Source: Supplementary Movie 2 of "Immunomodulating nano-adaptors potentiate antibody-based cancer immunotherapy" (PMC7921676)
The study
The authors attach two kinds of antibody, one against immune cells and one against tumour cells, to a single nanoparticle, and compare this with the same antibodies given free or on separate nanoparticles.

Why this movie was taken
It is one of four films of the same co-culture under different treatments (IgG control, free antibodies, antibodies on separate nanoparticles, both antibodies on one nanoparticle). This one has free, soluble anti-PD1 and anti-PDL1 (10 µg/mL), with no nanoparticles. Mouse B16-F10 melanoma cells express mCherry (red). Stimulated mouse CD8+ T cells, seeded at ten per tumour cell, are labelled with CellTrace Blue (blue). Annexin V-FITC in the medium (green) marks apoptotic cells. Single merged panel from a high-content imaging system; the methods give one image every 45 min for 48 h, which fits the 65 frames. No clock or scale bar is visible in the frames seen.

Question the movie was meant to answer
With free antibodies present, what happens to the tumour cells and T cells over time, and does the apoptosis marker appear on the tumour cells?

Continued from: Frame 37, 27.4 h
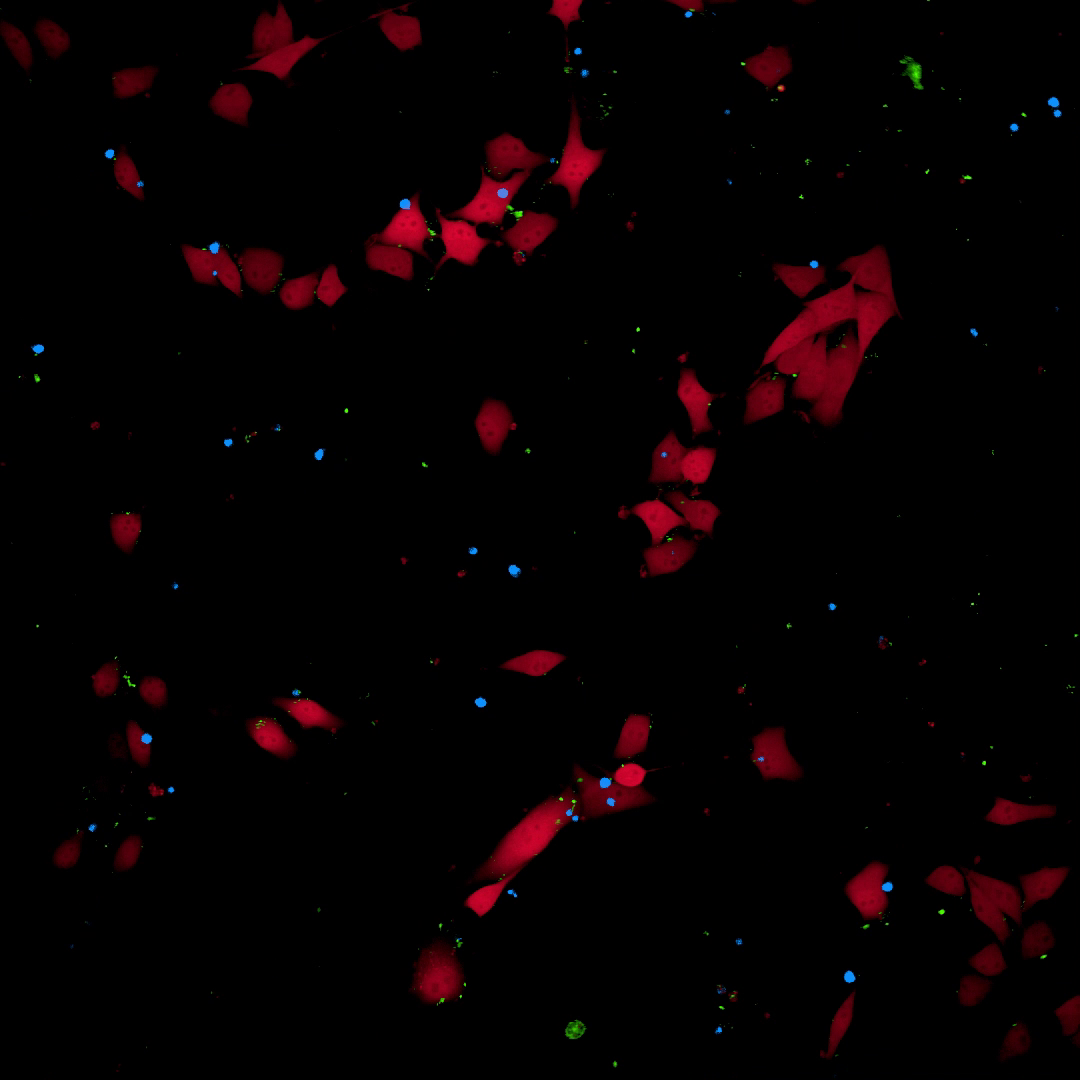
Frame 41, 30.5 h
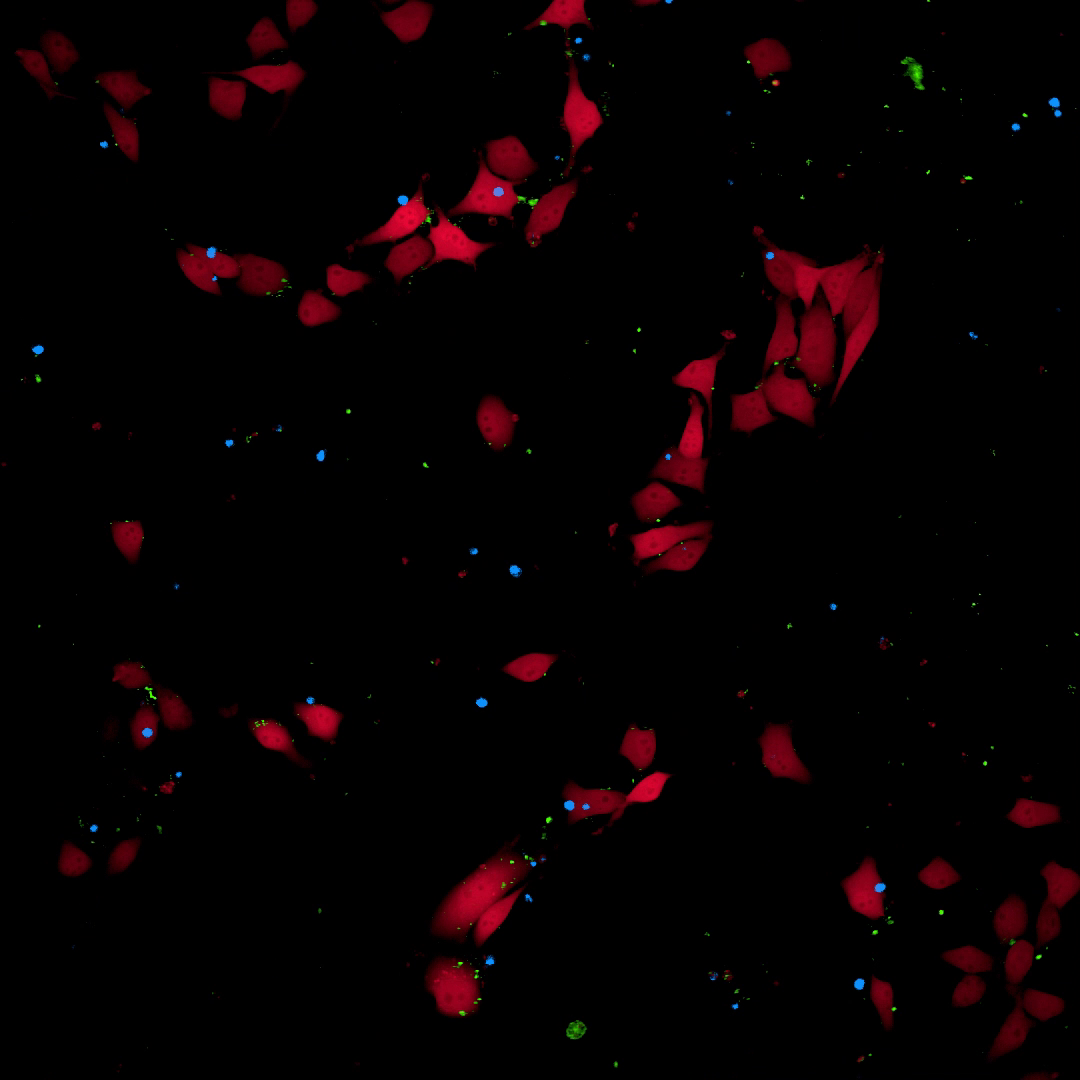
The compact bright melanoma cell beside the carrier of two T cells was retracting: it widens by 29.0 h and is a spindle again by 30.5 h, still a single cell with mCherry and no annexin V outline. That argues against both division and apoptosis. Its T cell-bearing neighbour draws away, carrying both T cells, and also stays intact.

The large elongated cell below pulls back and separates from them after 29.0 h, leaving annexin V-positive specks in the gap while others stay on its surface, as expected of adherent debris. In the upper cluster, the packed spindle cells spread into a looser fan. One cell reaches across to the lower group around 29.0–29.7 h, then withdraws, so these contacts between tumour cells are also transient. The lower group rearranges without losing a cell.

The T cell beside the upper-left spindle cell shrinks, probably deteriorating, while the tumour cell survives. I see no clear melanoma division or death in this interval.

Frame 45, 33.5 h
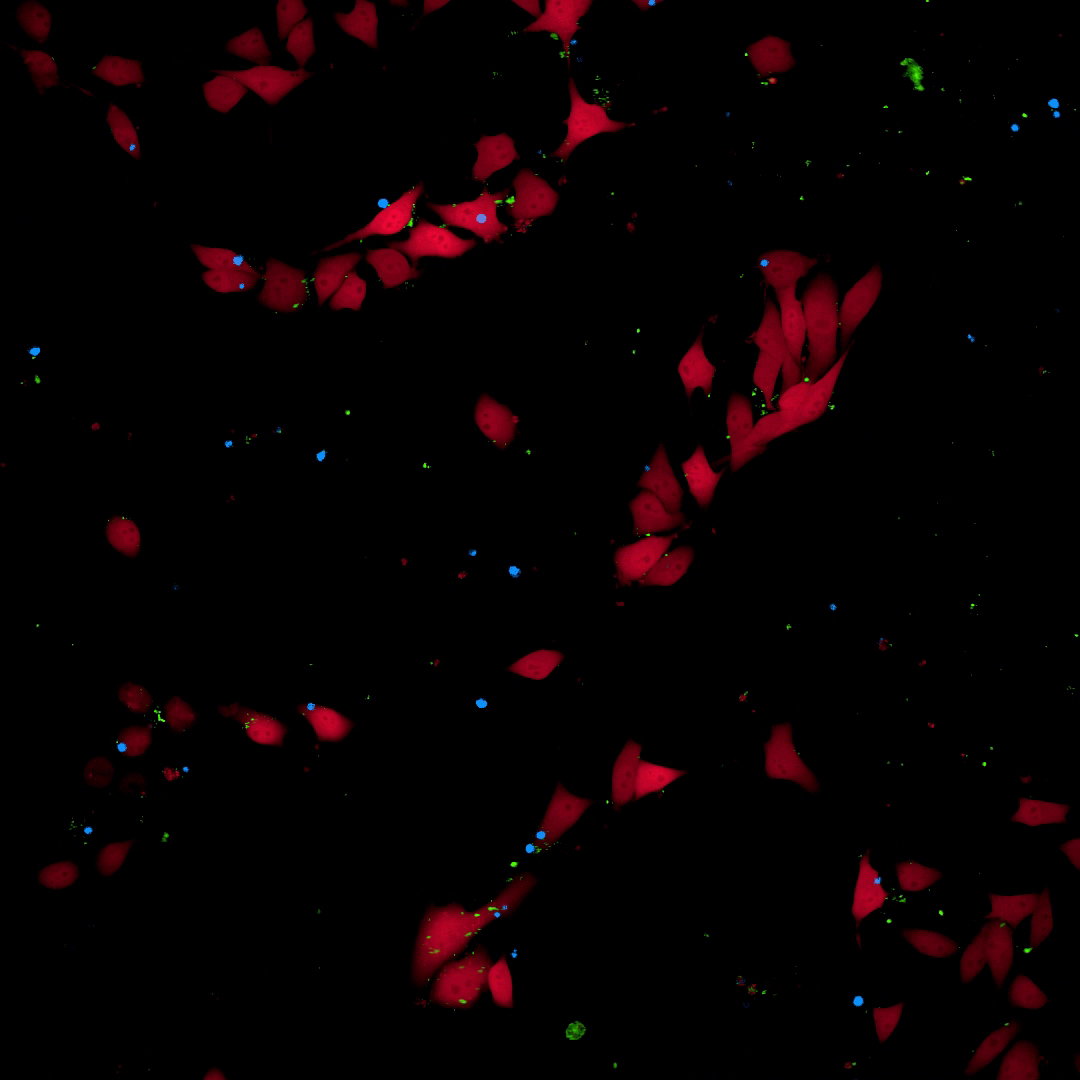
The melanoma cells are still completing mitosis, with T cells nearby but no visible killing. At the base of the upper cluster, a flat cell rounds up at 31.2 h, pinches into a two-lobed form at 32.0 h and has respread by 32.8 h, probably as two daughters that stretch along their neighbours. The return to spread shapes with mCherry and no annexin V outline argues that the rounding was division, not apoptosis.

The carrier of two T cells leaves the bright spindle cell, which stays against the squarish neighbour. The T cells trail at the carrier's rear, beside a process from the large cell below; all remain intact. The T cell on the lone cell near the lower edge group becomes smaller and irregular, while its host survives.

One small group deserves caution: its cells become rounder, beside two very dim, mobile cells. Such dim cells have been faintly visible there since about 23-25 h, and these are if anything clearer now, so weak expression or a position partly out of focus fits better than fresh mCherry loss. Annexin V marks only the clump between group members, so tumour apoptosis is not established.

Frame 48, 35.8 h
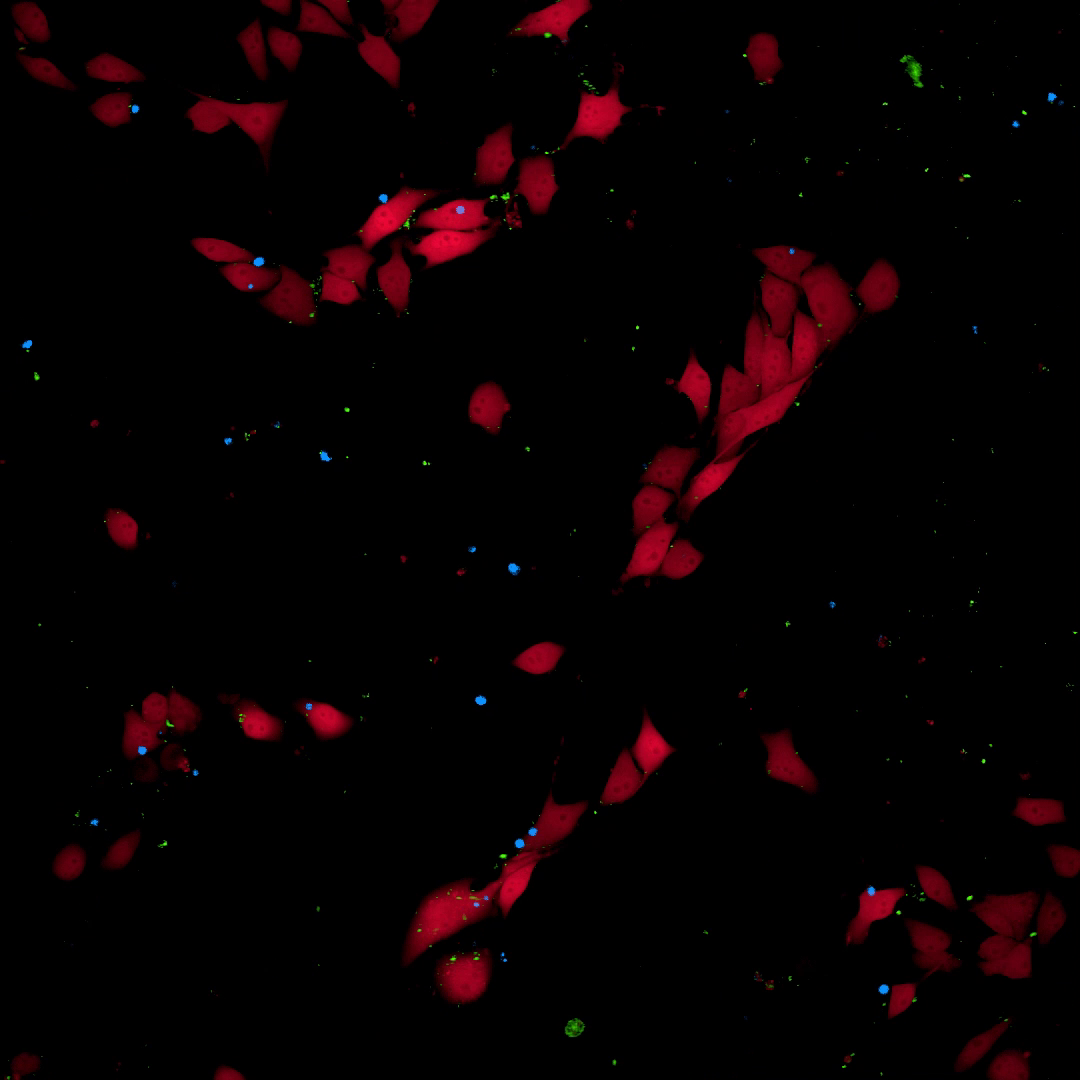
The melanoma cells are rebuilding the chain by crawling, and T cell-bearing hosts still survive. A bright cell between the groups stretches toward the upper cluster by 34.3 h, then aligns with its basal spindle cells. A smaller cell leaves the lowest group, crawls alongside the largest cell and reaches the carrier of two T cells by 35.8 h, with all retaining mCherry. The cell it leaves becomes compact and round, through either mitotic rounding or retraction; annexin V specks touch it but do not outline it.

The small group I flagged as rounding regains broad, angular contacts, arguing against progressive injury there, although its dim neighbours remain unexplained.

A free T cell comes to touch a small tumour cell near the lower edge without visible killing so far. The T cell on the lower chain fades, but the one beside the upper-left cell looks larger again, so its earlier shrinkage may have partly reflected focus or position.

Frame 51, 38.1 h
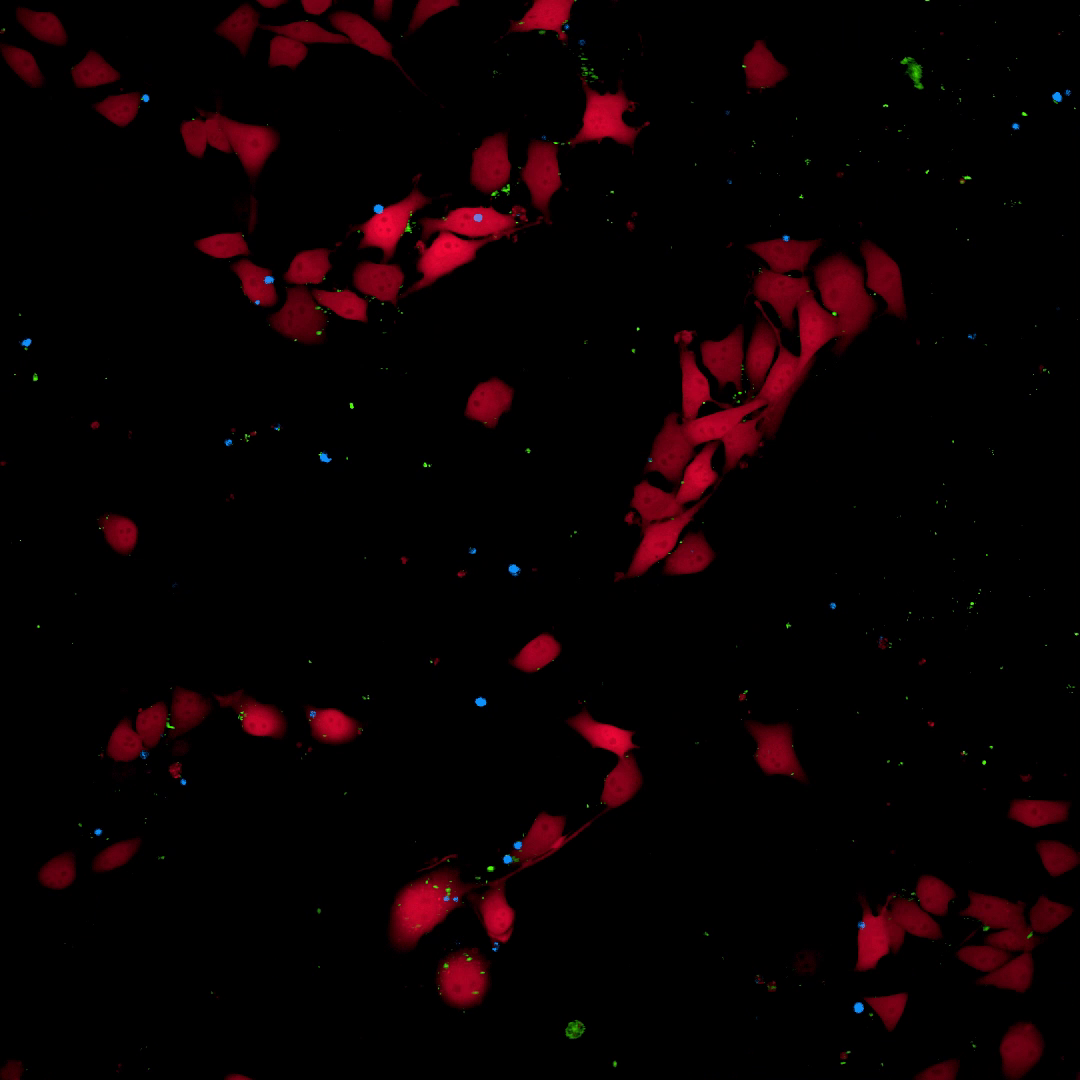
The melanoma cells still divide and migrate, and no tumour-cell killing is yet established. In the upper-left pair, the cell beside the triangular one rounds up, is two-lobed at 37.3 h and forms two small cells by 38.1 h, indicating division. The two dim neighbours of the small group all but disappear at 37.3 h, yet faint bodies are visible there again at 38.1 h. Weakly expressing cells passing in and out of focus explain this better than death, and annexin V does not rise on them. The mCherry-positive fragment beside them was present many hours earlier, so it is not their remains.

The largest lower cell, or one beside it, extends a thin process past the carrier of two T cells to the squarish cell, while its small neighbour pulls back. The compact cell below has stayed round for nearly 4 h without splitting, favouring retraction over ordinary mitosis; annexin V specks dot it without outlining it.

The T cell touching the small lower-edge tumour cell moves with it, and its partner spreads into a triangle, intact. Another T cell nearby shrinks while its host survives.

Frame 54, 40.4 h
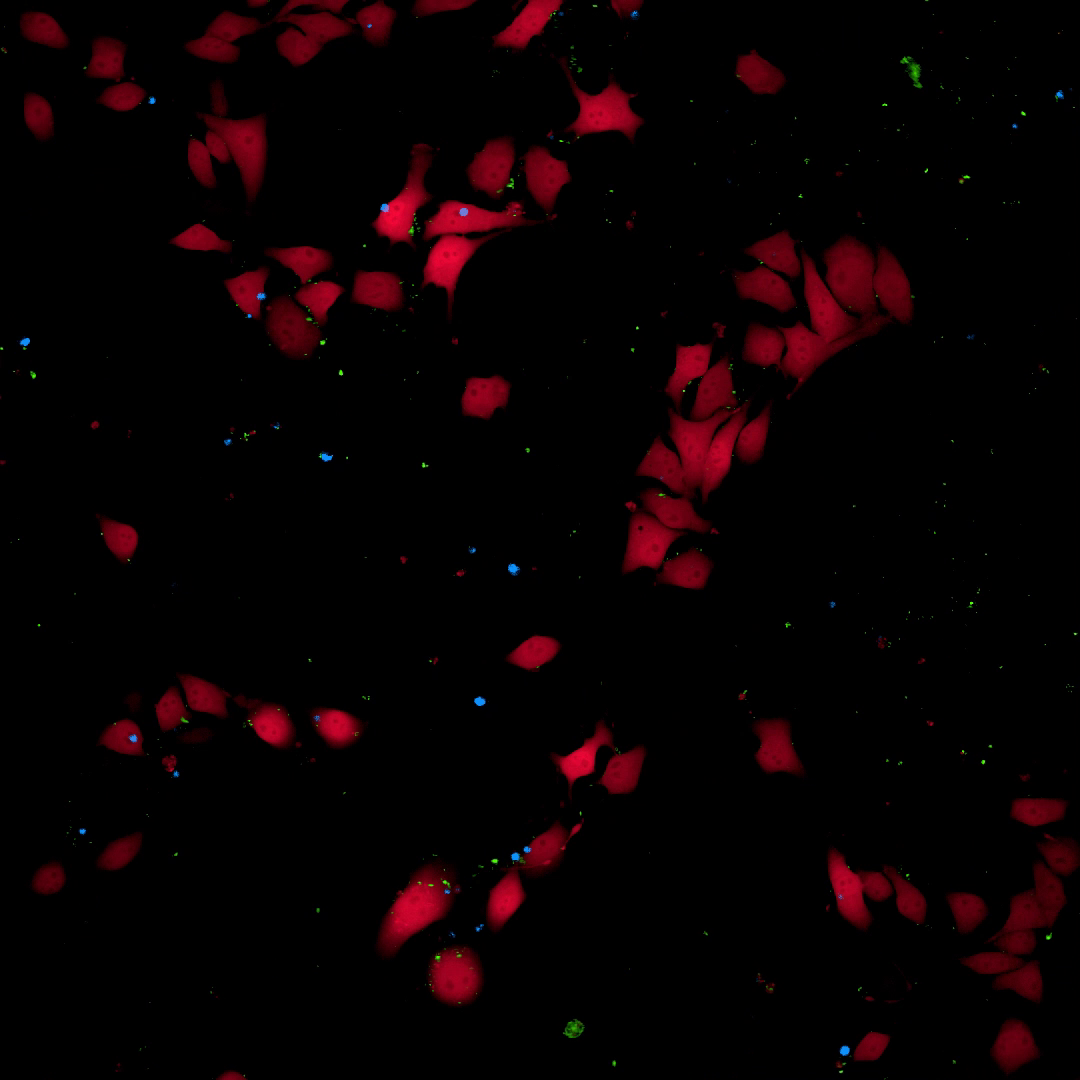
The melanoma cells keep exchanging contacts by extending and retracting, and those carrying T cells still survive. The long process from the lower cells breaks or withdraws after 38.1 h, leaving mCherry-positive pieces on the carrier of two T cells, so some mCherry specks here come from migration, not death. The bright cell reaches toward that carrier at 39.6 h, then pulls back. The chain also loosens as its middle cells separate. In the upper-left pair, both small daughters persist, supporting division.

The T cell atop the upper cluster disappears, and the one on the lower-edge group dwindles while its host elongates. Near the lower edge, the free T cell still accompanies its intact partner.

Two faint bodies remain beside the small group and keep shifting, as expected of weakly expressing or out-of-focus cells. Beside the lower-edge group, a very dim cell with dark, nucleolus-like spots is wrapped by its neighbour's process at 39.6 h. By 40.4 h that process has broken into mCherry-positive fragments and the dim cell has faded to a faint trace. It may have left focus or be dying, but annexin V does not mark it convincingly.

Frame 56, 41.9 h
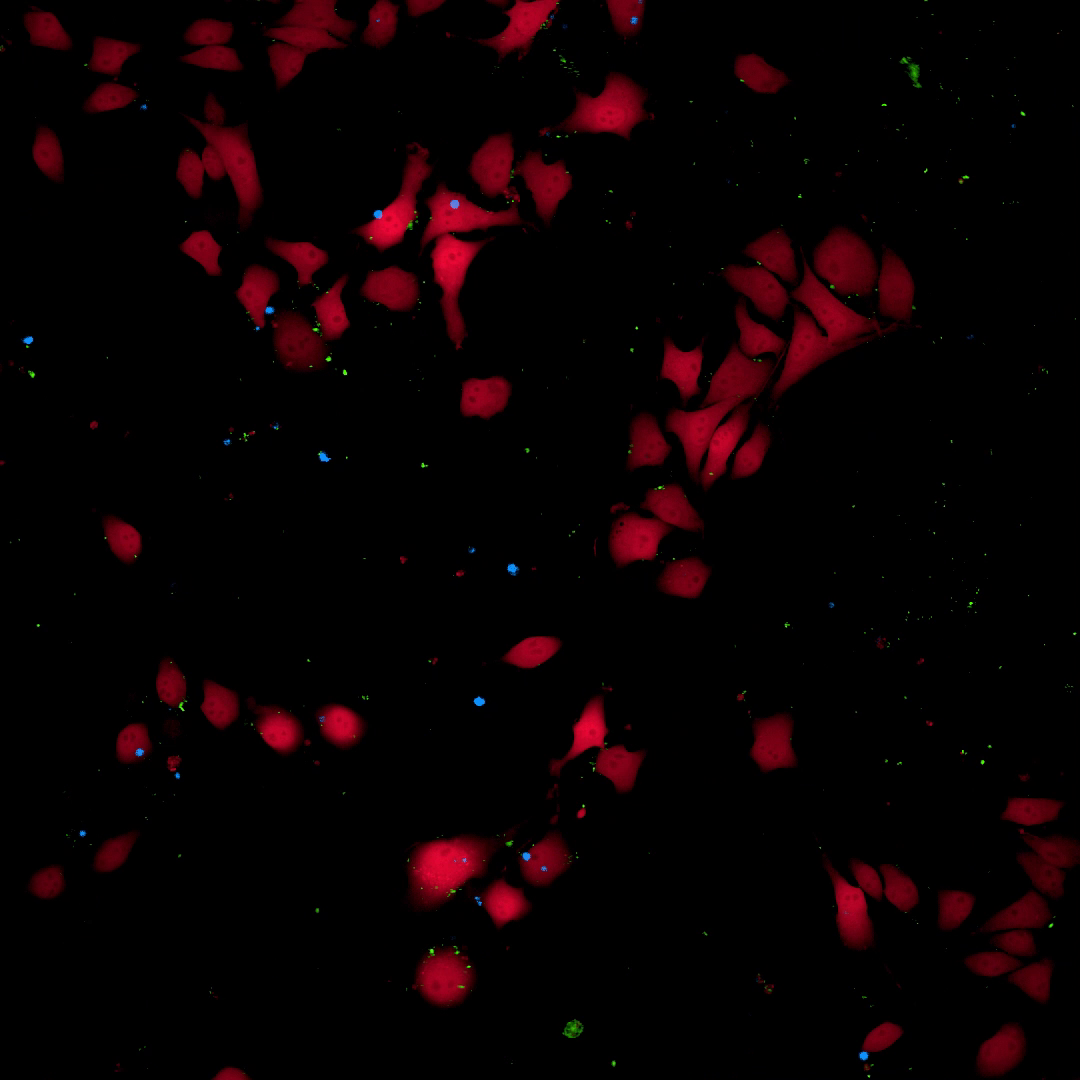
The melanoma cells are still remodelling their contacts by crawling, and cells carrying T cells still survive. The largest lower cell reverses: it contracts with a thin trailing tail at 41.1 h, then broadens beside the carrier of two T cells, taking its T-cell pieces and annexin V specks with it. The carrier becomes more compact but keeps its mCherry. Fragments left between it and the bright cell mark the withdrawn process, supporting shedding by migration rather than death. The chain's cells spread and separate without clear division.

The compact cell below has stayed round for nearly 8 h, too long for ordinary mitosis. It could be retracted or stalled in mitosis, but annexin V still only dots it.

The very dim cell beside the lower-edge group is lost from view by 41.9 h, leaving only thin mCherry-positive strands of the process that had wrapped it. It gains no annexin V, so death, detachment and a change of focus remain indistinguishable. The two faint bodies beside the small group are still there, which weakens any case for general loss of dim cells. One free T cell also disappears near the field's edge, while the lower-edge T cell still moves with its intact partner.

